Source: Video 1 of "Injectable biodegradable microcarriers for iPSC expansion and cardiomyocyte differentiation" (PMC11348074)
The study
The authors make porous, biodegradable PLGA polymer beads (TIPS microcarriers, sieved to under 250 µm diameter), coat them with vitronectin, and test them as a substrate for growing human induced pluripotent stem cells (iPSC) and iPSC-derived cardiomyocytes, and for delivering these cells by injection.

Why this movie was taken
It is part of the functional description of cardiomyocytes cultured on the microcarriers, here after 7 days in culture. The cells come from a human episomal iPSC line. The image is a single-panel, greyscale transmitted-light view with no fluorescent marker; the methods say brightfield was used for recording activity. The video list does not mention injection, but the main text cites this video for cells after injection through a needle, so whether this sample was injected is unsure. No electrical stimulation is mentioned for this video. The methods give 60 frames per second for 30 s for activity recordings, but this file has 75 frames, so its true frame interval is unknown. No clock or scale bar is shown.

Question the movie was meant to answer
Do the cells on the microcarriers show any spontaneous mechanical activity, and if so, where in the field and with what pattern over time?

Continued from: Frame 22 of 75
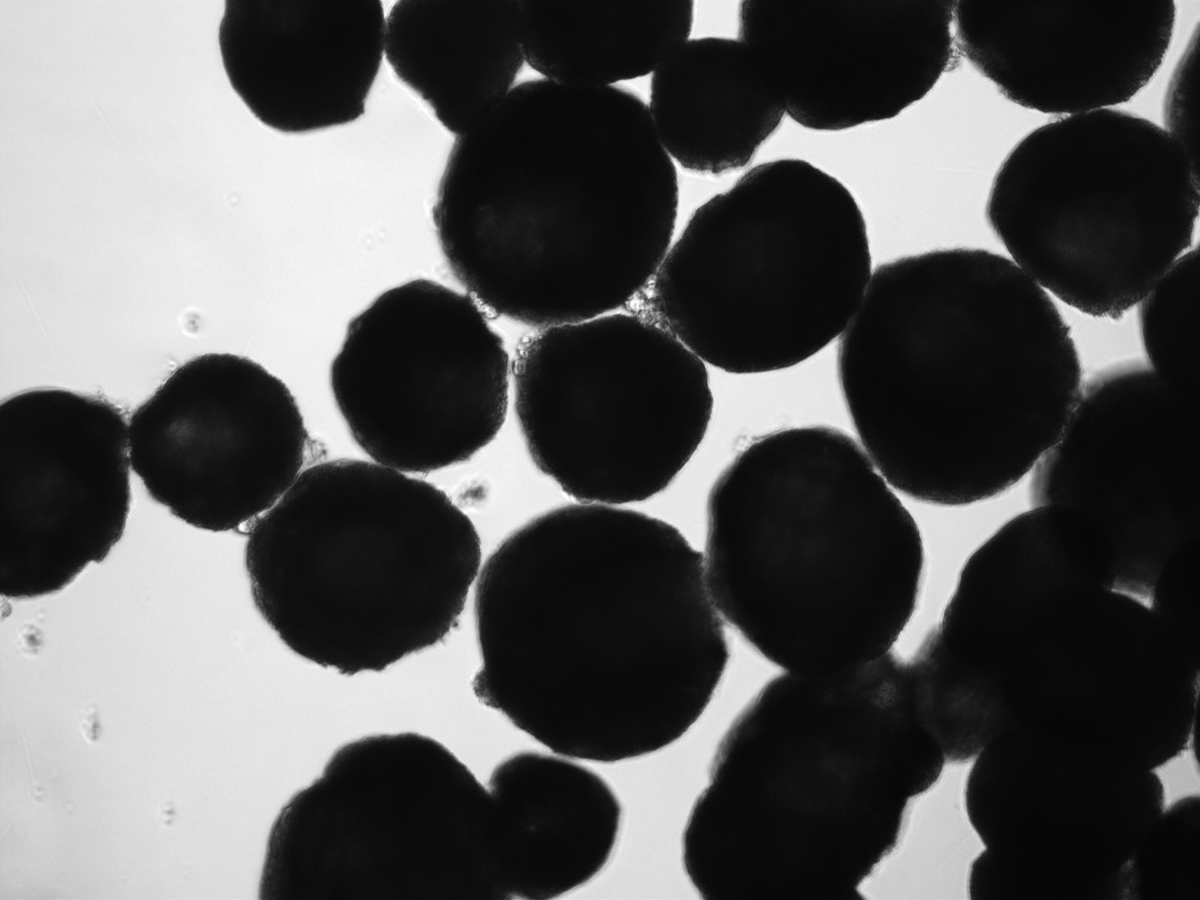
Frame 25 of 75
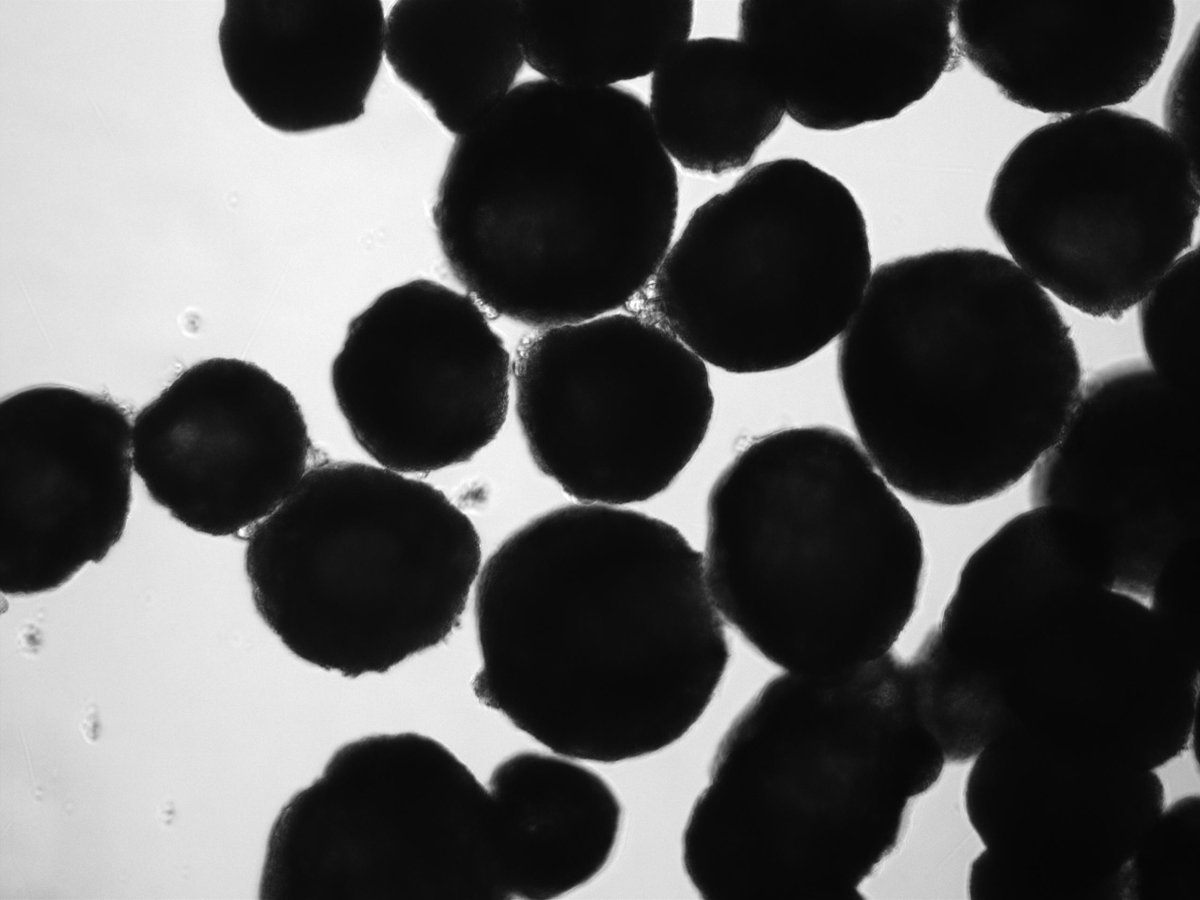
Cardiomyocytes at the contact between the middle and inner carriers of the chain are probably contracting, drawing the two together. The middle carrier moves toward the inner one by about 3% of its own diameter, and the inner one shifts slightly away from it and less far, so the space between them closes. The tissue and the bright rounded body at the edges of the contact appear squeezed. Most of the motion takes two frames, an abrupt rise like that of the shared pull in the cluster; the open-area loose bodies stay still, arguing against flow or dish movement.

The outer carrier moves the opposite way across the chain at the same time, carrying its attached rounded body. It may be levered around their shared contact, or pulled by hidden cells. Because the middle carrier reverses its earlier direction while the outer one does not, this is not simple elastic recoil of the whole chain.

The small left-hand carrier of the central cluster reaches its outermost point in the first frame and then starts back inward, so its own pull is ending as the chain contracts. The chain stroke follows the shared pull by about six frames. Regular beating remains unproven.

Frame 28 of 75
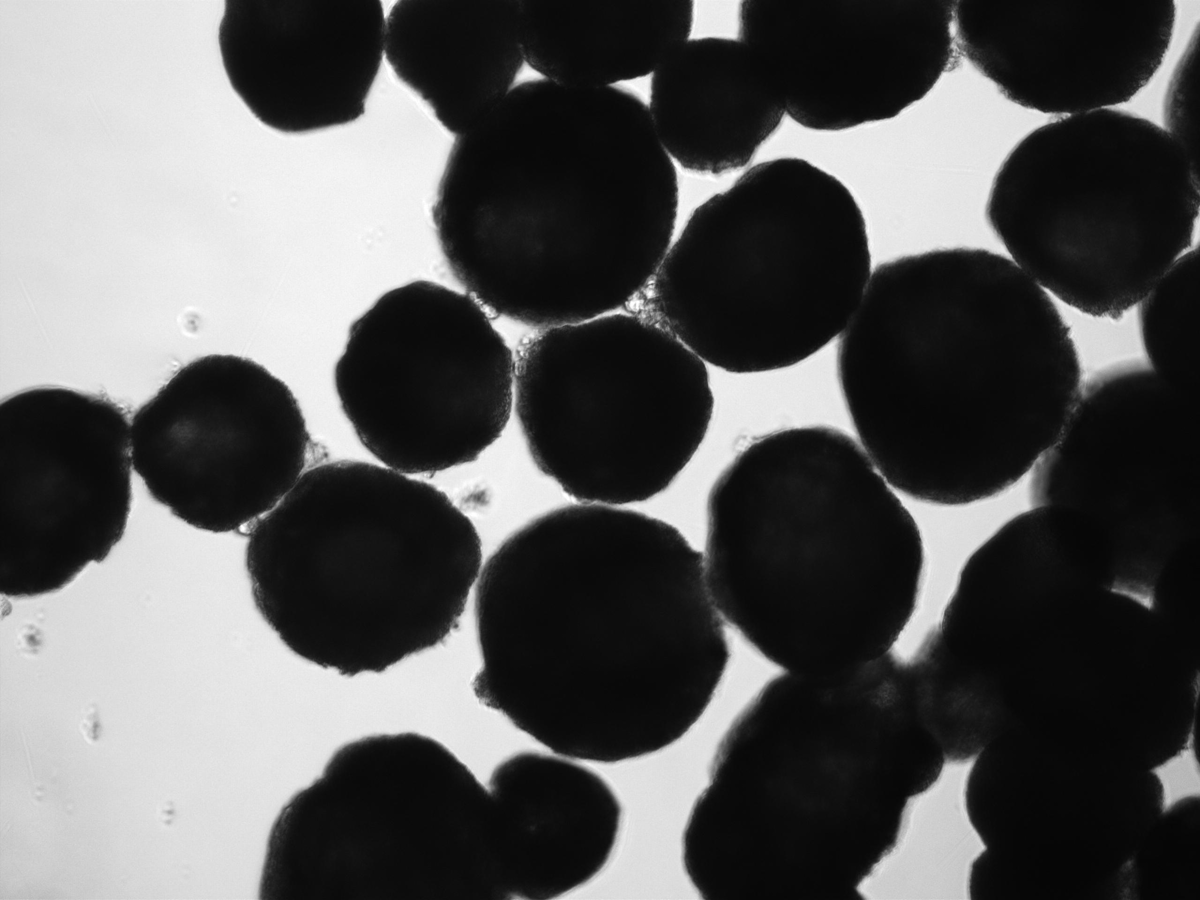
The chain's cardiomyocytes are probably relaxing after their contraction. The middle carrier swings back away from the inner one in steady steps over all three frames, and the outer carrier swings the opposite way again, which supports the idea that the two lever about their shared contact. The rise took about two frames and most of the return takes at least three, as expected if calcium clearance lets myosin release more slowly than it engaged, although a pull elsewhere could also move them back.

The small left-hand carrier of the central cluster also returns, moving back toward the lower central carrier by similar small steps and closing about half of the gap. This slow inward travel resembles the drift between frames 5 and 14, so that drift was probably also the relaxation after an outward pull, one made before or as the recording began. The loose body beneath it follows again; those in the open area do not. Both sites are now letting go in the same frames, while the rest of the cluster is almost at rest. A regular rhythm needs more cycles.

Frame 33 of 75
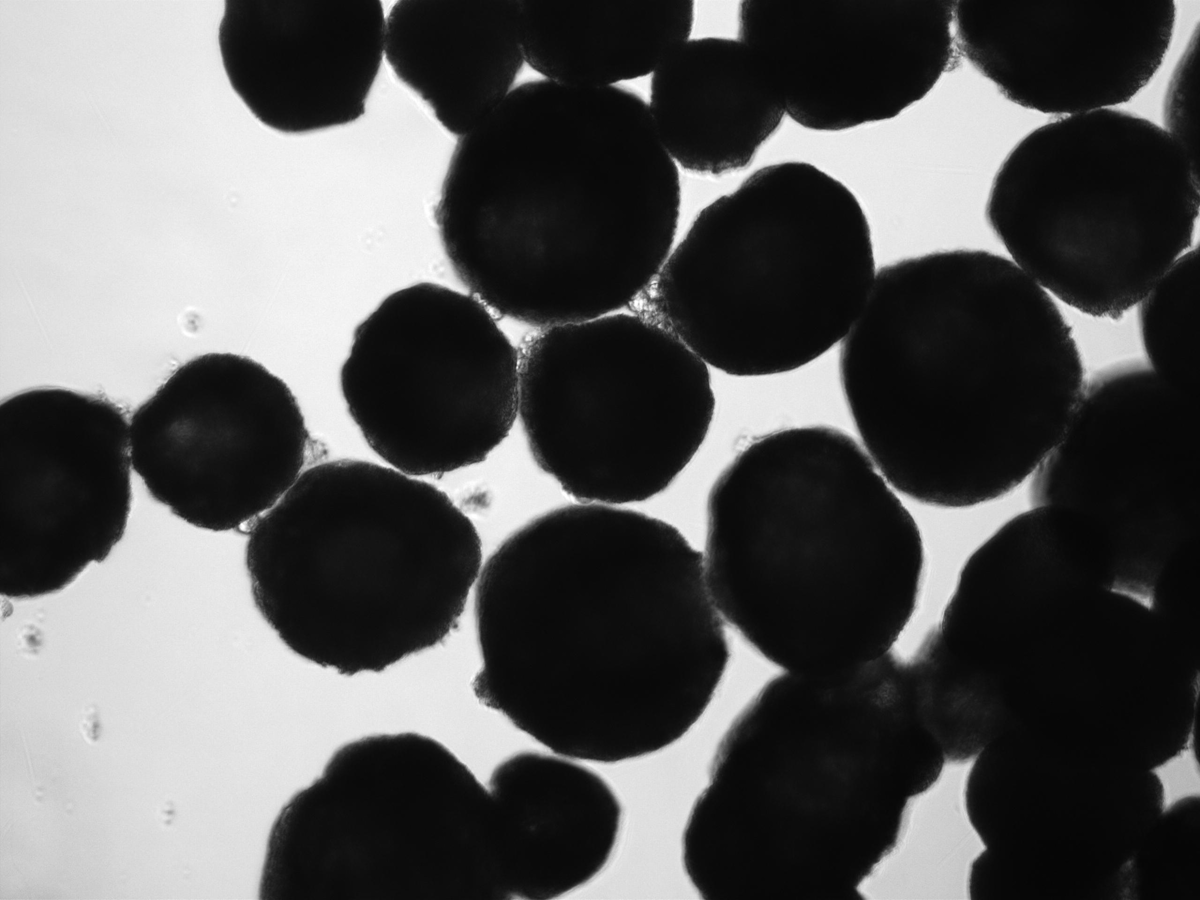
Cardiomyocytes in the central cluster probably contract together a second time. For three frames the small left-hand carrier only continues its slowing inward return. In the fourth, it, the lower central carrier and the egg-shaped one start to shift, and in the last frame several carriers step together toward the crowded side: the small one again, the large upper one, the egg-shaped one with its granular clump, the large bead beyond and, least of all, the lower central one. The egg-shaped carrier moves about 2% of its own diameter. Loose bodies in the open area and the carriers below the cluster stay put.

A shared step of this kind also came at frame 17, about 16 frames earlier, and again after the small carrier had drifted back toward rest. This recurrence is the best evidence so far for rhythmic activity and argues against settling, though one interval cannot establish regularity. Coupled contractions at several contacts, or one strong pull passed through attached tissue, could both produce it. The chain's middle carrier only drifts slightly farther from the inner one, as if that contact were finishing its relaxation, so the chain does not share the step.

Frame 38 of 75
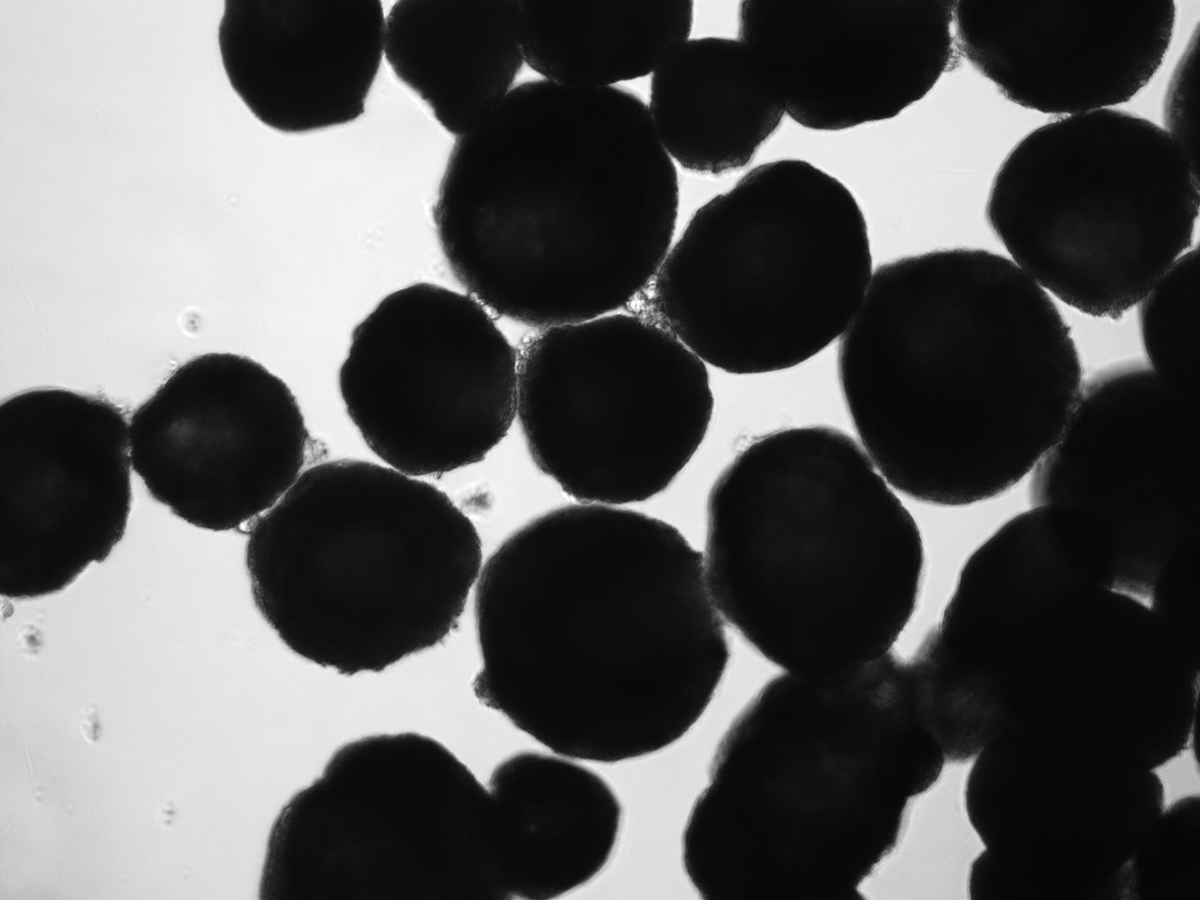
The central cluster is probably relaxing from its shared pull. After one more small step toward the crowded side, the egg-shaped carrier and the large upper one drift back outward, and the granular clump between them goes too. The large bead beyond returns almost as far; the small left-hand carrier returns by a similar amount and the lower central one by less. The chain, the carriers below and the open-area loose bodies stay put, so the return belongs to the cluster. It takes about four frames where most of the inward step took one, as expected if myosin releases gradually while stretched tissue recoils.

The small left-hand carrier is carried back with its neighbours and then stops, leaving its gap narrow. After the earlier shared step this carrier had swung far outward within a few frames; this time it has not. The site that pulls it outward therefore does not fire at a fixed delay after the shared contraction, which favours separate, loosely linked groups of cells over one synchronous beat.

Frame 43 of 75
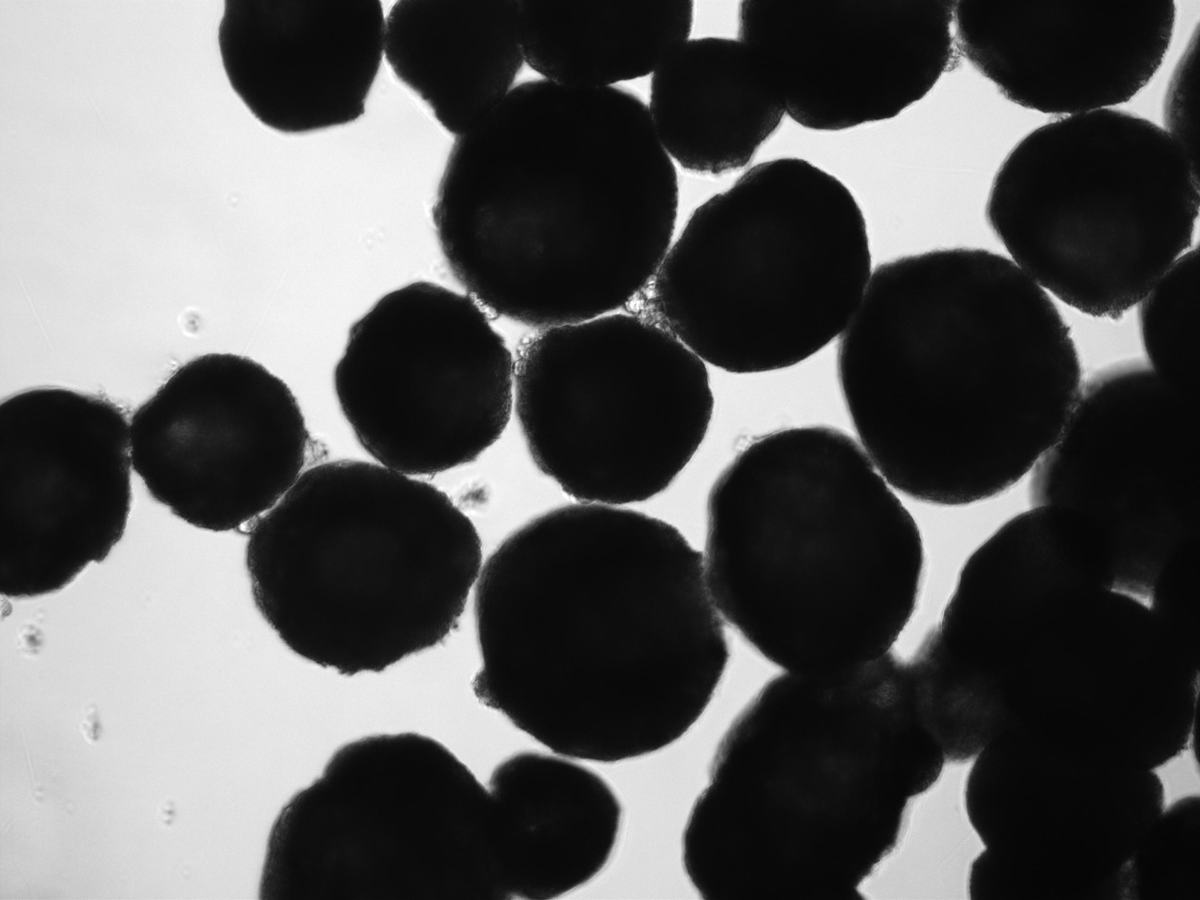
Cardiomyocytes elsewhere on the small left-hand carrier of the central cluster are probably pulling it outward for a second time. The carrier holds for a frame, then moves outward in growing steps from about frame 40, well past where it last rested, which reopens a bright slit between it and the lower central carrier, itself almost still. Growing steps from a standing start fit an active pull better than recoil. The granular cells again stay with the lower central carrier as the gap opens, so the force-bearing cells are more likely hidden on the bead faces or at another contact. The loose body beneath moves with the carrier and about as far.

This site's outward pulls start roughly 20 frames apart. The shared contractions of the cluster came about 16 frames apart, and this outward pull followed the second one by several frames more than it did the first, so the two rhythms seem loosely coupled at best. The egg-shaped carrier only drifts outward as it finishes relaxing. The chain's middle and inner carriers twitch together very slightly around frame 42, barely closing their contact; this may be passive, and is far weaker than the stroke at frame 25.

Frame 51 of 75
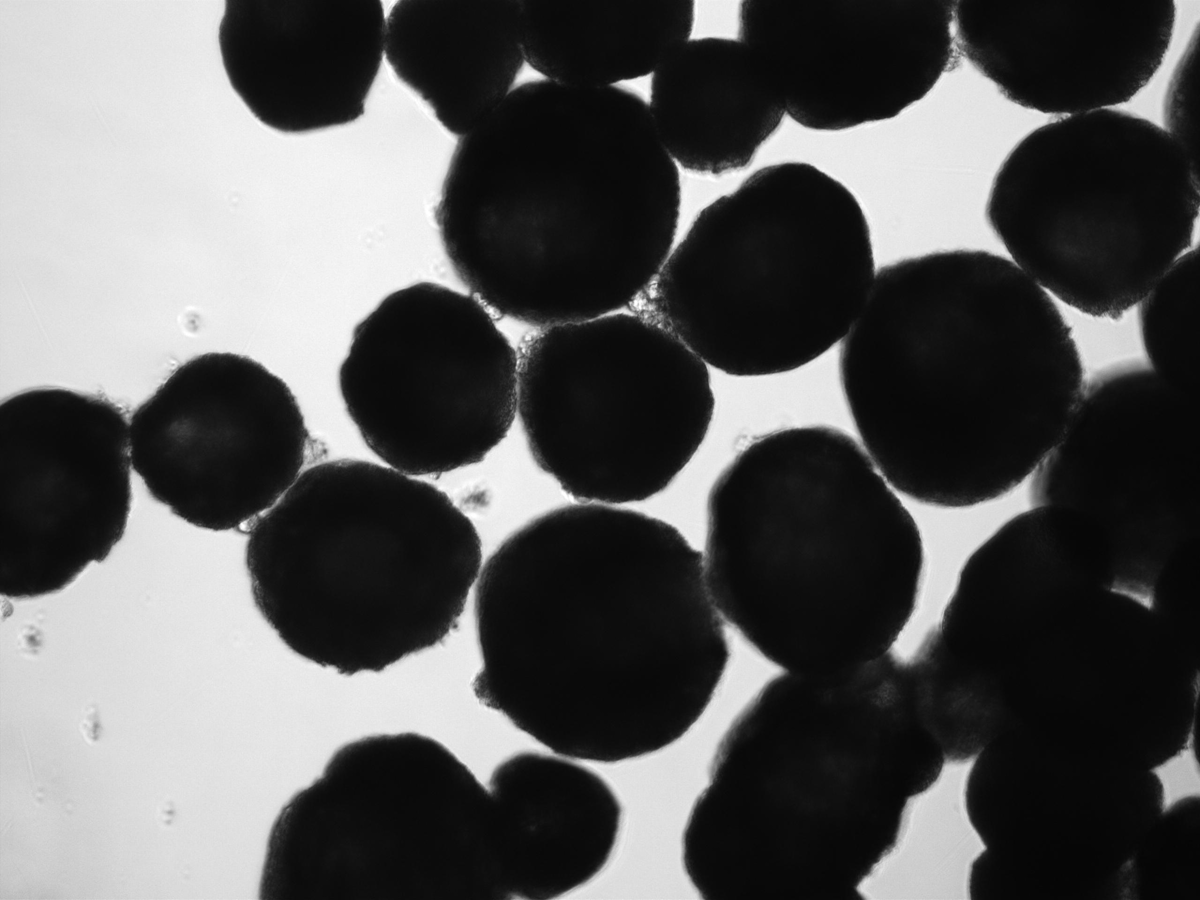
Cardiomyocytes in the central cluster are probably contracting together for a third time. The cluster stays quiet at first, while the small left-hand carrier completes its outward pull, holds near its outermost point around frames 45 to 47 and then starts to drift back, narrowing its gap with the lower central carrier. The shared pull begins faintly around frame 50, and in the last frame the small carrier moves again as the large upper carrier, the egg-shaped one with its clump, and the large bead beyond step abruptly toward the crowded side; the lower central carrier shifts least. The chain, lower carriers and open-area loose bodies stay essentially still.

Shared steps at frames 17, 33 and 51, about 16 and 18 frames apart, make a nearly regular spontaneous beat the best explanation, as expected if pacemaker activity triggers repeated calcium release. The small carrier's outward pulls began near frames 19 and 40, some two and seven frames after the start of a shared step. That suggests two weakly coupled groups of cells, though the cycles are few. With the frame interval unknown, no beat rate follows.

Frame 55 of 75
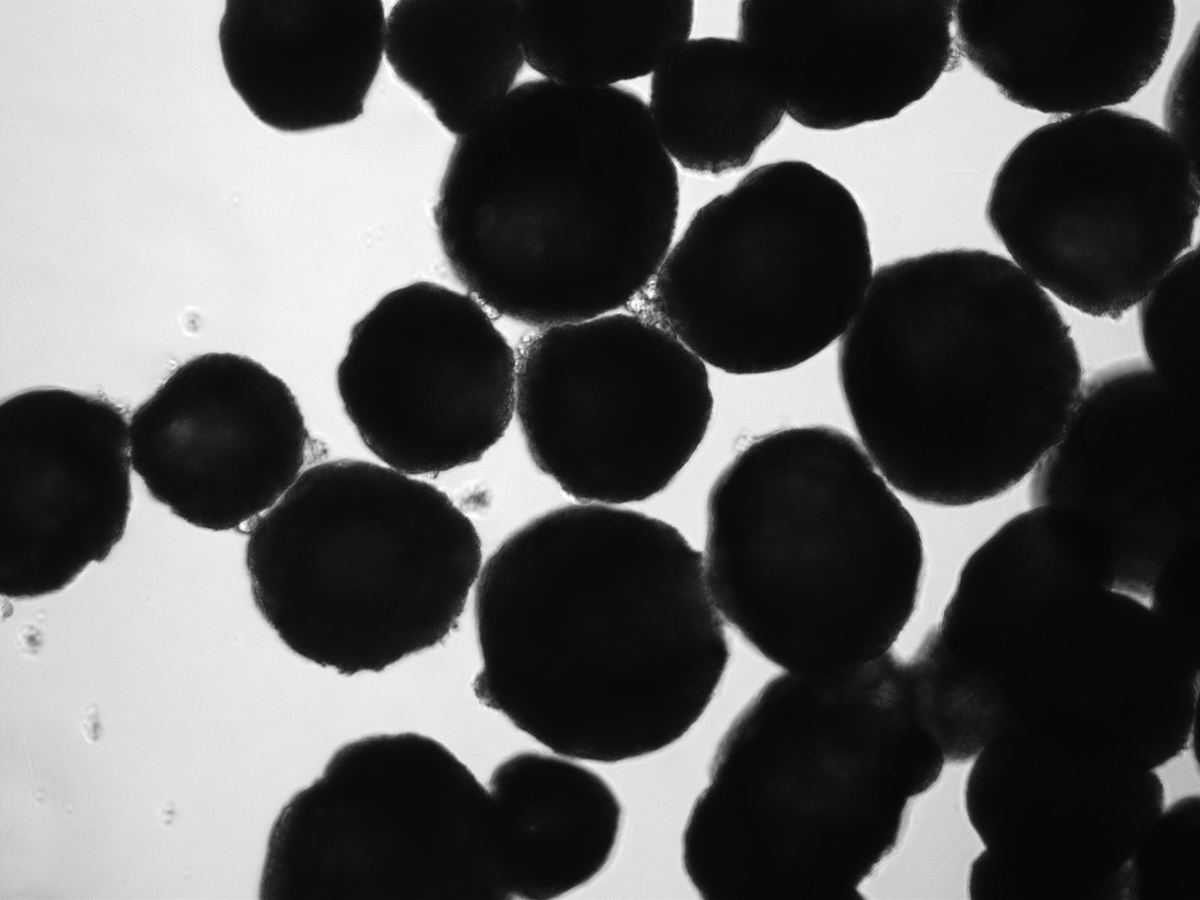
The cardiomyocytes driving the central cluster's shared pull are probably relaxing again. The egg-shaped carrier edges slightly farther toward the crowded side, holds for about a frame, then drifts back outward over the last two frames. Its granular clump and the large upper carrier go with it, as does the large bead beyond, by slightly less, and the lower central carrier by least. The chain, lower carriers and open-area loose bodies stay put, so the return belongs to the cluster.

Much the same order of abrupt step, short peak and slower return followed the pull at frame 33. That supports a repeated contraction cycle: myosin probably lets go as calcium is cleared, and stretched tissue recoils. Because several carriers return together, attached tissue probably links them mechanically; electrical coupling is not shown. The small left-hand carrier moves back about as far as the large upper one, so it is probably just carried along. It shows no clear outward pull of its own, unlike after the first two shared contractions.

